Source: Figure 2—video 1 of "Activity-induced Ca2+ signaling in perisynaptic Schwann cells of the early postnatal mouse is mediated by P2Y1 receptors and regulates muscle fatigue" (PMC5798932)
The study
The authors use diaphragm muscle with its phrenic nerve, dissected from young mice, to ask how the glia at the neuromuscular junction (terminal/perisynaptic Schwann cells, TPSCs) respond to nerve activity and whether this matters for muscle function.

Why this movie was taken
It is part of the basic description of the preparation. The tissue is from a postnatal day 7 Wnt1-GCaMP3 mouse, in which Schwann cells, including TPSCs, express the calcium sensor GCaMP3 (green, brighter when calcium rises). The phrenic nerve is stimulated at 40 Hz tonically for 45 s. Four panels: top left, brightfield at 4X; top right, GCaMP3 fluorescence of the same hemi-diaphragm at 20X, with the myosin inhibitor BHC present to block movement; bottom left and right, two consecutive fluorescence recordings of the same sample at 60X, separated by a rest period. The printed clock runs from 0.00 to 59.80, taken to be seconds. The exact stimulus onset on this clock is not stated, and there is no scale bar.

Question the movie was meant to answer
What happens to the muscle and to Schwann cell calcium before, during and after nerve stimulation, where, and how do the two 60X recordings compare?

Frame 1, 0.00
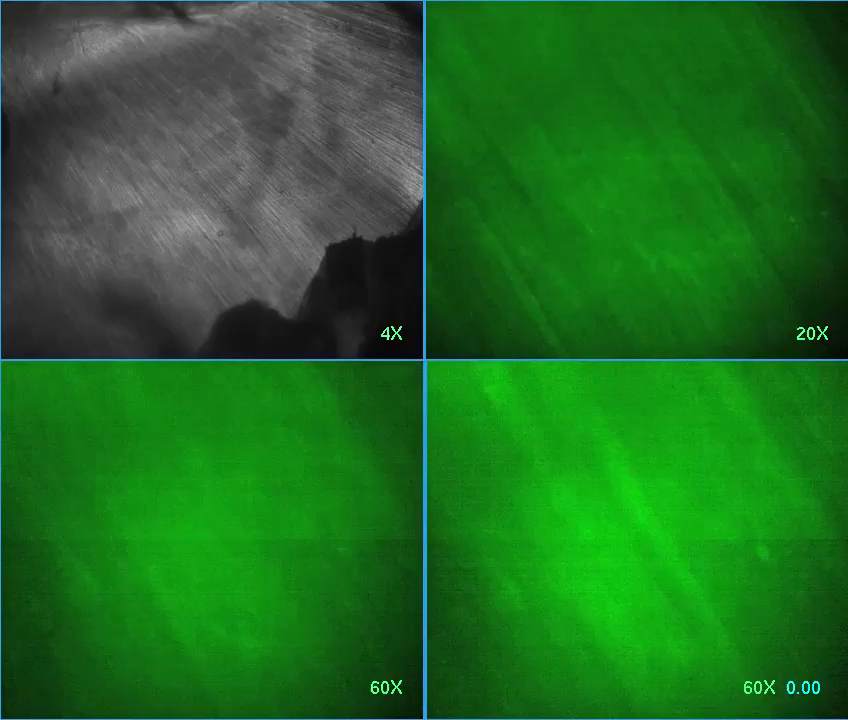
The diaphragm is a sheet of parallel muscle fibres, seen in brightfield as fine oblique striping that ends at a dark, opaque margin, probably rib or body wall. Phrenic motor axons branch across the sheet, and at P7 each fibre is typically contacted at one endplate near its middle. There, an action potential releases acetylcholine, which depolarises the fibre and triggers contraction. Terminal Schwann cells cap each nerve terminal, while other Schwann cells wrap the axons leading to it. From other work, these glia detect transmitter or co-released ATP through receptors that release calcium from internal stores. The 40 Hz train will drive the synapses hard, testing whether the glia respond, which ones do, and whether they can respond again after rest.

The preparation now appears to be at rest. The fibres lie extended in brightfield, though one frame cannot exclude movement. GCaMP3 shows no bright cell clusters at 20X or 60X, only diffuse haze and faint streaks along the fibres, consistent with low Schwann cell calcium. Much of that haze is probably tissue autofluorescence and out-of-focus light, so the somewhat brighter background in the second 60X recording is not evidence of higher glial calcium.

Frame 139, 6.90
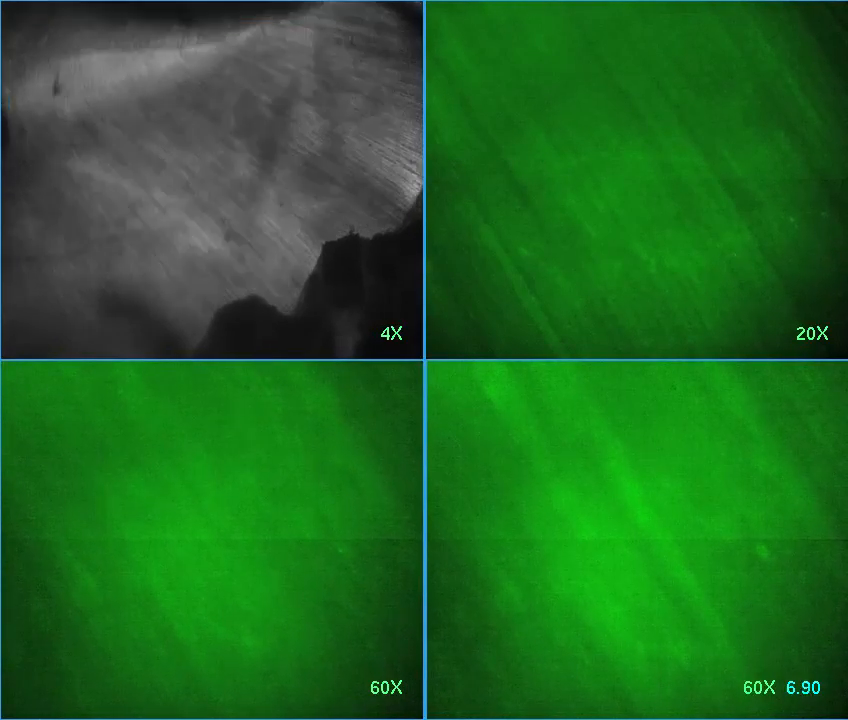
The muscle has begun to contract, almost certainly because the 40 Hz train has started. Its fibres held still through 6.80, then by 6.90 the sheet had shortened: its far border, with the pale band that is probably central tendon, is drawn inward, and the fine striping is smeared by movement and loss of focus. The dark margin shifts toward the sheet too, but only about a fifth as far, which fits a rib or body-wall attachment that gives a little under load. At 40 Hz, action potentials probably arrive faster than the fibres can relax, so twitches would fuse into sustained tension, though one contracted frame cannot show that.

Schwann cells show no clear GCaMP3 rise yet at 20X or in either 60X recording. If the panels share a stimulus onset, contraction precedes any detectable glial response. That fits acetylcholine opening muscle ion channels within milliseconds, whereas receptor-driven store release in glia is slower. The fluorescence fields barely move; at 20X that fits BHC blocking myosin, so their stillness does not mean the nerve is silent.

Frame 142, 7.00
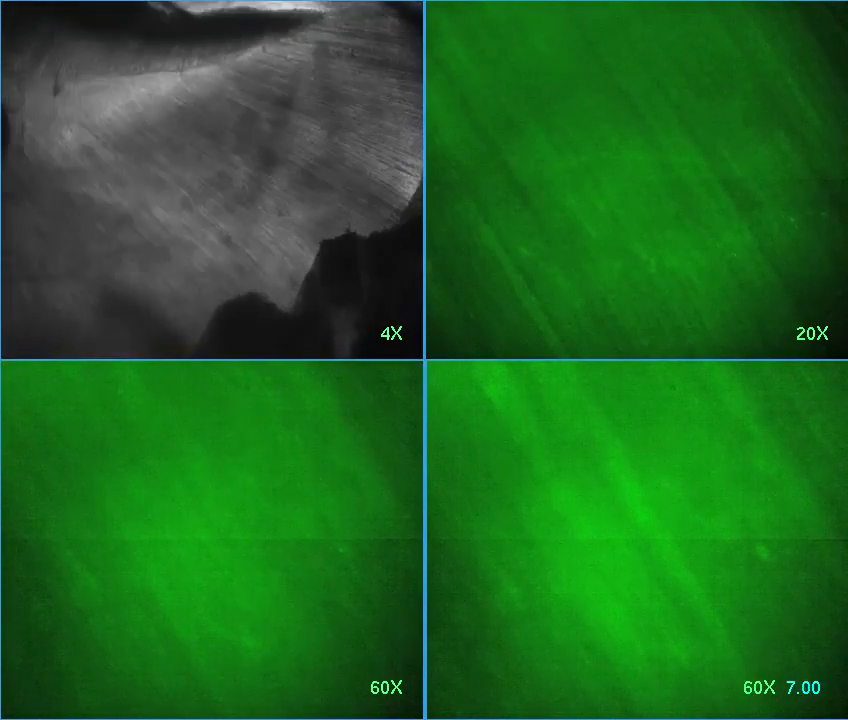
The muscle is still shortening 0.1 s later, so the contraction was only partly developed at 6.90. The pale band that is probably central tendon has been drawn further toward the rib side, together with a strip of dark opaque tissue attached beyond it, and clear bath starts to show behind that strip. The rib margin is pulled inward too, but far less, so the attachment is stiff rather than fixed. Fibre striping is clearer than at 6.90, suggesting slower movement or a sheet back in the focal plane.

If the train is running at 40 Hz, about four nerve impulses fit in this interval. Each probably releases more sarcoplasmic reticulum calcium before the last has been cleared, so cross-bridge force sums toward tetanus. Immature P7 fibres, which in other work contract and relax slowly, would favour this fusion. Continued shortening without visible re-extension fits that, but two frames cannot show a plateau.

Schwann cells still show no GCaMP3 rise at 20X or in either 60X recording, so any glial response lags the muscle, provided the panels share a stimulus onset.

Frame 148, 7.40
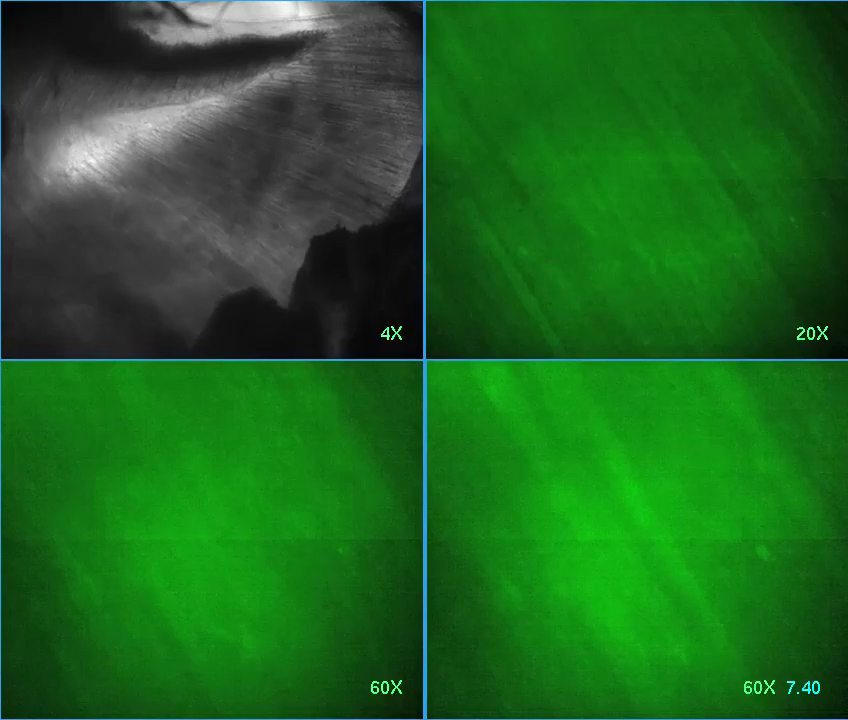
The muscle continues to shorten but is slowing, as expected when twitches fuse and force approaches a tetanic plateau. The pale band and the dark tissue attached to it move toward the rib side mainly in the first 0.2 s, then more slowly, with no visible re-extension. About 16 impulses would fit in this interval at 40 Hz, so calcium is probably staying high between them and keeping cross-bridges cycling, while tissue stiffness and the rib attachment, itself pulled slightly further inward, increasingly oppose shortening. A 0.1 s clock step spans four impulses, so ripple from single twitches could be missed. The pale band's brightening probably reflects bunching or tilting tissue, not calcium, because this view is brightfield.

Schwann cells still show no GCaMP3 rise in any fluorescence recording. If onsets are shared, the glial lag now exceeds about half a second.

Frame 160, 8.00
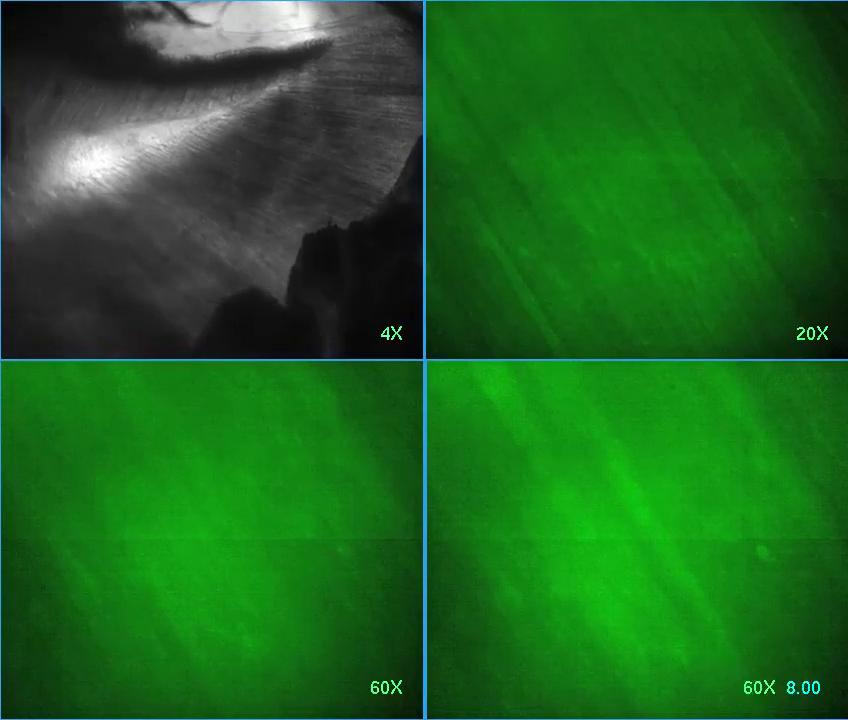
The muscle is approaching its tetanic plateau but has not quite reached it. The pale band has covered roughly nine tenths of its travel and is still creeping toward the rib side at 8.00, with no re-extension. The load now also shows on the attachment: the outer part of the dark rib or body-wall margin, which had moved little, is pulled visibly inward. Sustained shortening while the nerve presumably keeps firing suggests that transmission and excitation-contraction coupling are keeping up, with active force increasingly balanced by stretched tissue and the attachment. Whole-sheet shortening would not reveal failure at a few endplates.

Schwann cells still show no GCaMP3 rise at 20X or in either 60X recording, so with a shared onset their lag reaches about 1.1 s. Receptor-driven release would need transmitter to activate G-protein signalling and build enough IP3 to open the stores, a plausible source of delay. The contracting fibres' own calcium should be high by now, and BHC blocks myosin rather than calcium release. Its absence from the fluorescence therefore fits a sensor confined to the neural crest lineage, not muscle.

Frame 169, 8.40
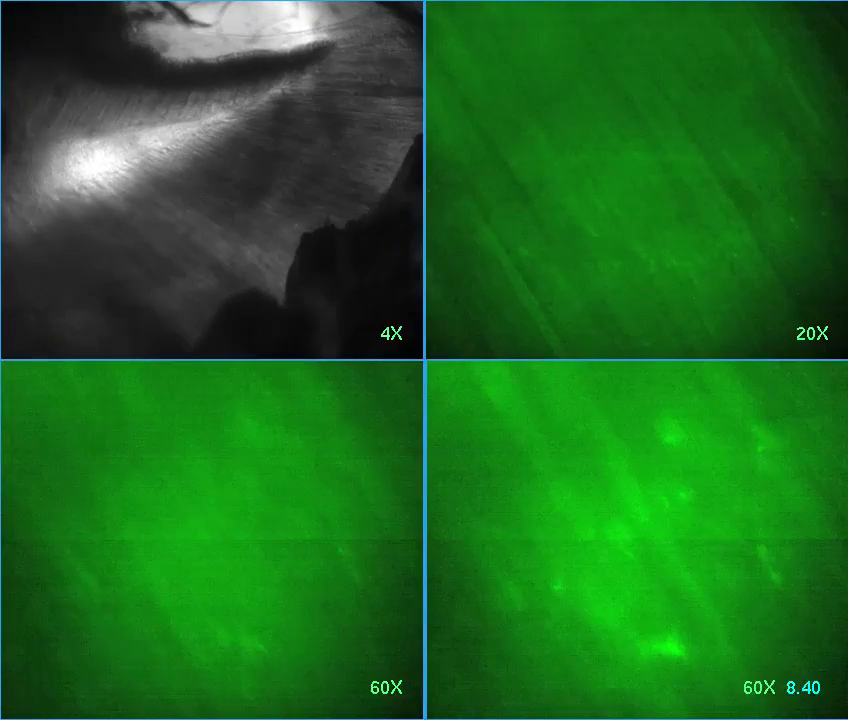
Schwann cells have begun to respond: in the second 60X recording, separate clusters raise their GCaMP3 signal while the muscle, still creeping slightly shorter, is close to its tetanic plateau. The lower cluster, a rounded cluster toward the opposite edge and a slender cell nearer the side begin almost together by 8.20-8.30, and several others, including cells between them, by 8.40. Near-simultaneous starts in separated cells do not look like a wave passing from neighbour to neighbour. More likely, each cell detects transmitter at its own synapse and releases stored calcium once its receptor signalling crosses threshold. The compact, scattered clusters suggest terminal Schwann cells capping endplates, though the signal alone cannot identify them.

With a shared onset, glia trail the first visible shortening by about 1.3 s. The first 60X recording shows only faint early rises, at matching positions, suggesting the same cells are just starting. The earlier second response could reflect priming by the first train, or imperfect alignment of the recordings. No clear rise is visible at 20X.

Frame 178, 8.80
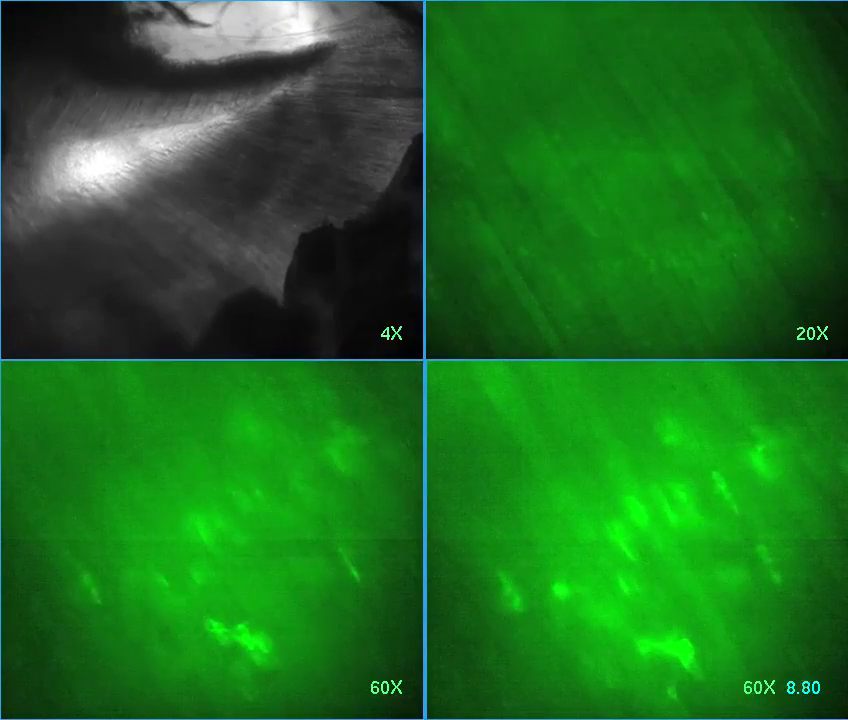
The same Schwann cells are now responding in both 60X recordings: the first is catching up with its own GCaMP3 rise, and its clusters match those in the second. In the first recording the rounded cluster near one edge and the slender cell climb most of the way by about 8.50 and the lower cluster by 8.60, central cells and the bright upper cell are about half risen by 8.80-8.90, and the left-hand cells have only started. Cells take almost the same order in the second recording, each roughly 0.1-0.4 s earlier. Response speed therefore probably belongs to each cell or its synapse, and rest has left these cells able to respond again.

Many clusters form a broad band crossing the fibres, and several are elongated along the fibre axis. This strengthens their identification as terminal Schwann cells in the endplate band. Their signal holds or grows between impulses, consistent with accumulating store release.

The muscle stays shortened. At 20X, most of the points that can be resolved have just begun to brighten, by about 5% on average, so this field is only slightly later.

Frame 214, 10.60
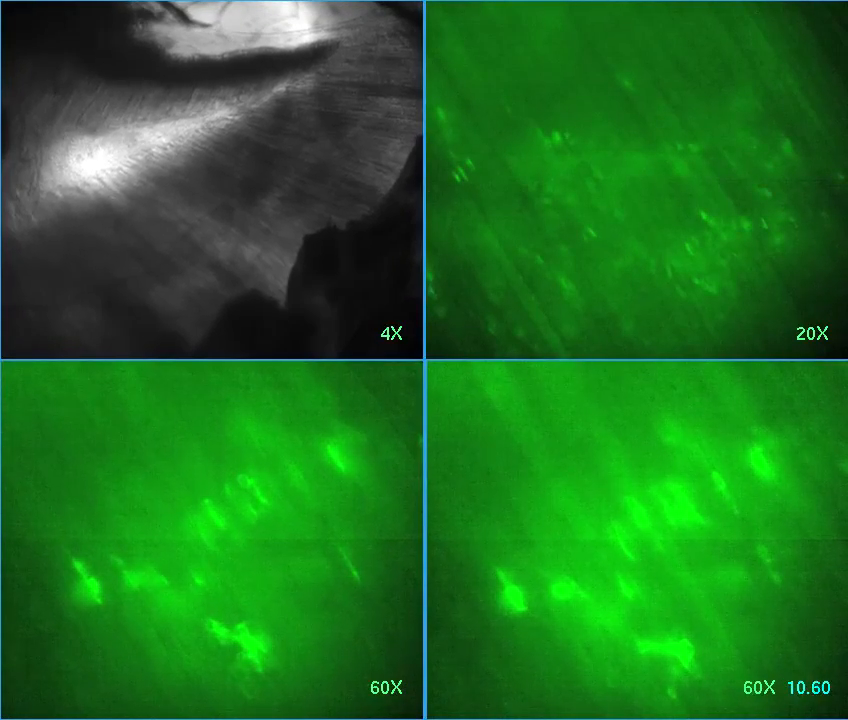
Terminal Schwann cells across the endplate region have now joined the response and are bringing calcium to its height. At 20X, scattered points are clear by 9.20 and still gaining at 10.60, averaging about a third above rest, in a broad, irregular band across the fibres. No sharp line of signal along nerve branches is evident, so the response appears concentrated at synapses. In the study's ATP movie axonal Schwann cells light up under ATP but not under this train, so they can report calcium. Because BHC blocks movement in the 20X sample, contraction is not needed to trigger these glia. In the study's other movies, diaphragms lacking the P2Y1 receptor show almost no response to this train although muscarine still activates their glia, so a released purine is the likelier cue.

In the first 60X recording the left and left-central clusters pass half their rise only by about 9.20-9.30 and keep gaining through this interval, while the slender cell begins to fade. The two recordings match closely in responding cells.

The muscle reaches its greatest shortening at about 9.20, then starts to give: a small step back at 9.30 is followed by slow creep, the earliest sign that force is fading.

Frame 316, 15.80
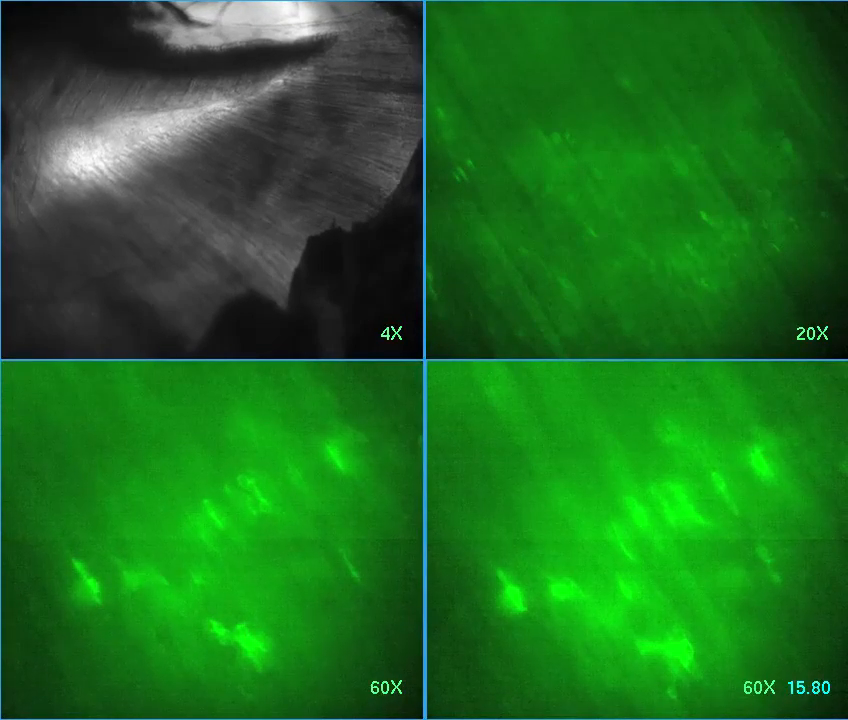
Many terminal Schwann cells are now clearing calcium although the 45 s train should still be running. At 20X, points across the endplate region stay clear until about 12.40, then fade steadily, so by 15.80 their signal averages little more than half its height, leaving a few bright, including a pair near one edge. Pumps are probably outpacing release as receptors desensitise, stores empty or terminals release less transmitter or ATP. Bleaching could contribute, but the points fade more than their surroundings.

The 60X cells sustain calcium longer. In the first recording the left-central group loses about a quarter of its signal and the bright upper cell less, while the lower cluster stays bright. The second recording looks almost unchanged, but its brightest clusters saturate the display, so early declines there could be hidden. Decay may differ between synapses, though microscope sensitivity also differs.

The muscle remains strongly shortened but keeps giving: the pale band and attached dark tissue creep steadily away from the rib-side attachment, by several percent of the shortening. This suggests early force fade, from transmission failure or fibre fatigue; these images cannot distinguish them.

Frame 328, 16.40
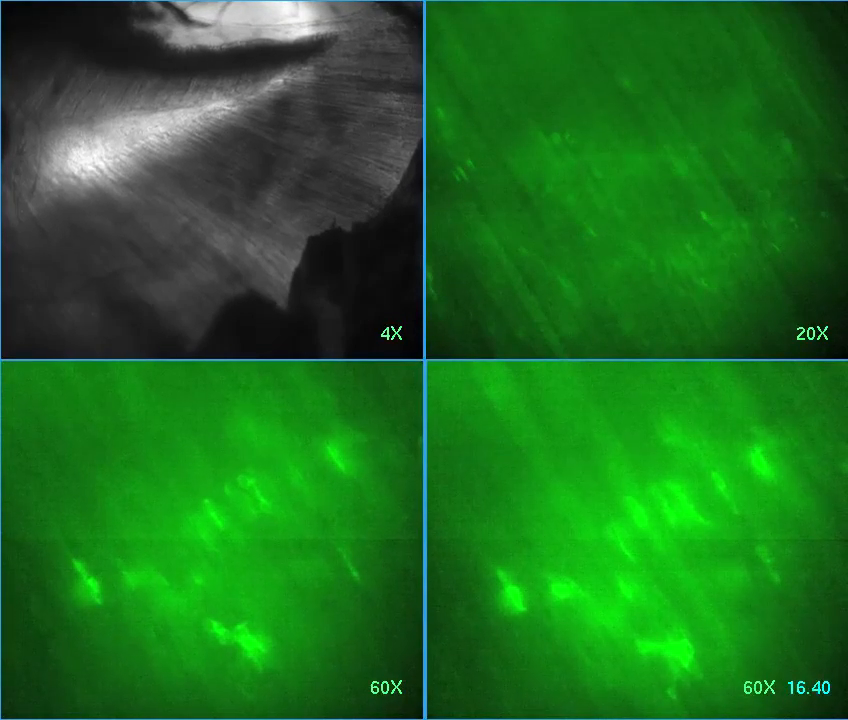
The system did not visibly change over this 0.6 s, in which about 24 impulses would fit if the train is still running. The terminal Schwann cells that are still responding hold their calcium steady. In both 60X recordings the same clusters stay lit at nearly the same brightness, with no blinking, spread or new recruitment, and at 20X the few remaining points are at most slightly dimmer, within frame-to-frame flicker.

Individual cells switched on within a few tenths of a second, so the lack of visible decline over a longer interval shows that their calcium falls far more slowly than it rose. That fits a gradual shift in the balance between store release and pumping, as drive wanes or receptors desensitise, rather than an abrupt shutoff. No cell shows a calcium oscillation on this timescale.

The muscle stays strongly shortened with no clear further yielding, so any force fade is also slow.

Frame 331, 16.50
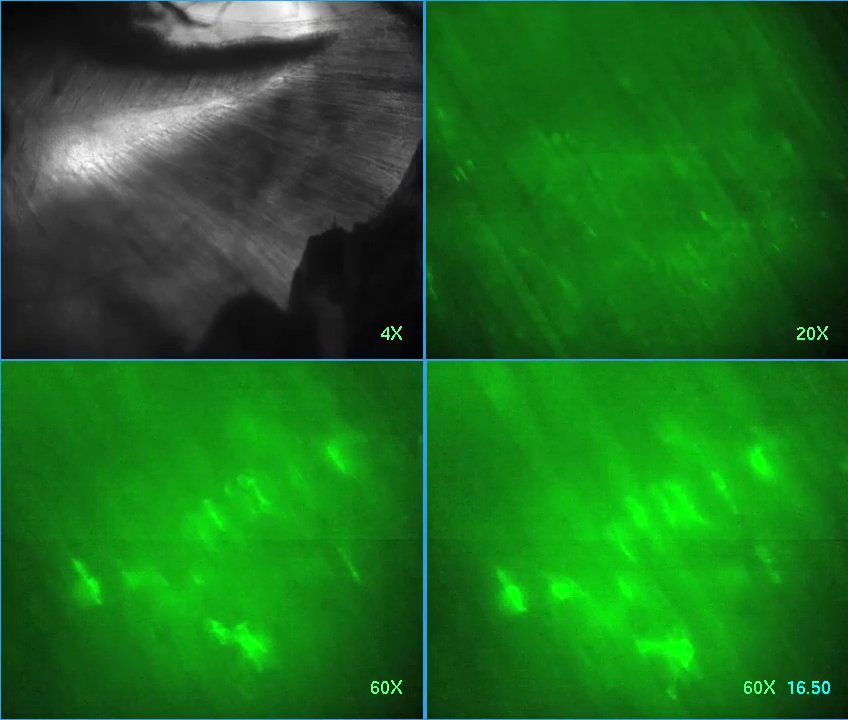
The muscle gives slightly in this 0.1 s. The pale band and its attached dark tissue shift away from the rib-side attachment by about 2% of the total shortening, the outer part of the rib margin recoils a little, and the striping beside the band sharpens. The step is small, but it is more than ten times faster than the creep seen up to 16.40, and it resembles the step back at 9.30. Some fibres have probably lost force together, for example because impulses failed to pass the nerve branches or endplates, while most of the sheet stays shortened. Ordinary ripple between twitches is a weaker explanation, since exact 40 Hz stimulation would be sampled at the same phase every 0.1 s. A single step cannot show whether the loss lasts, or separate transmission failure from fibre fatigue, a slip of the tissue or a brief gap in the brightfield recording.

Terminal Schwann cells show no matching change: the same clusters hold their GCaMP3 signal in both 60X recordings and at 20X. Since these are separate recordings, this does not show that the glia ignore the drop in force.

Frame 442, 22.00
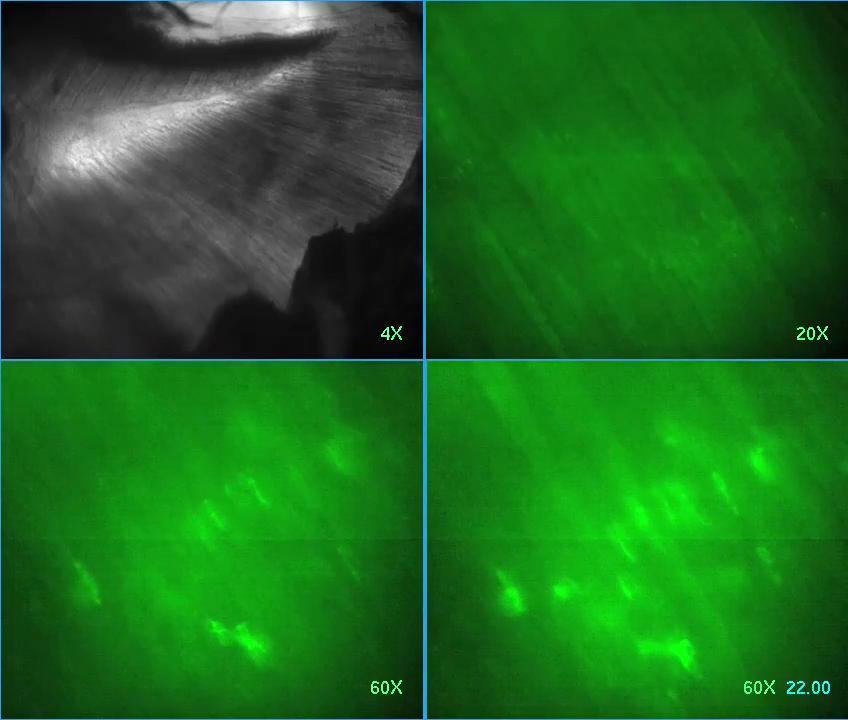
Terminal Schwann cells are still clearing calcium while the muscle holds most of its shortening. At 20X nearly all points across the endplate region have sunk toward the background. In the first 60X recording the left-central group falls through half its peak by about 18.40 and is nearly gone by 22.00. The left and bright upper cells drop to a third and a half of theirs, and the slender cell dims too, while the lower cluster keeps over four fifths. Release, probably through IP3 signalling, therefore seems to wane at different rates in different cells under the same train.

The second recording dims less, and mainly in the left and left-central cells, each by about a quarter; its central and lower clusters change little. Its left-central cell stays bright where its counterpart has faded, so decay is not a fixed property of each synapse. The first train may have altered clearance or store filling, though focus, or saturation of the brightest cells, could contribute.

The muscle yields slightly further, including a smaller step at 21.80, without regaining the length lost at 16.50. This favours slow force fade over a passing ripple, but transmission failure and fibre fatigue remain inseparable.

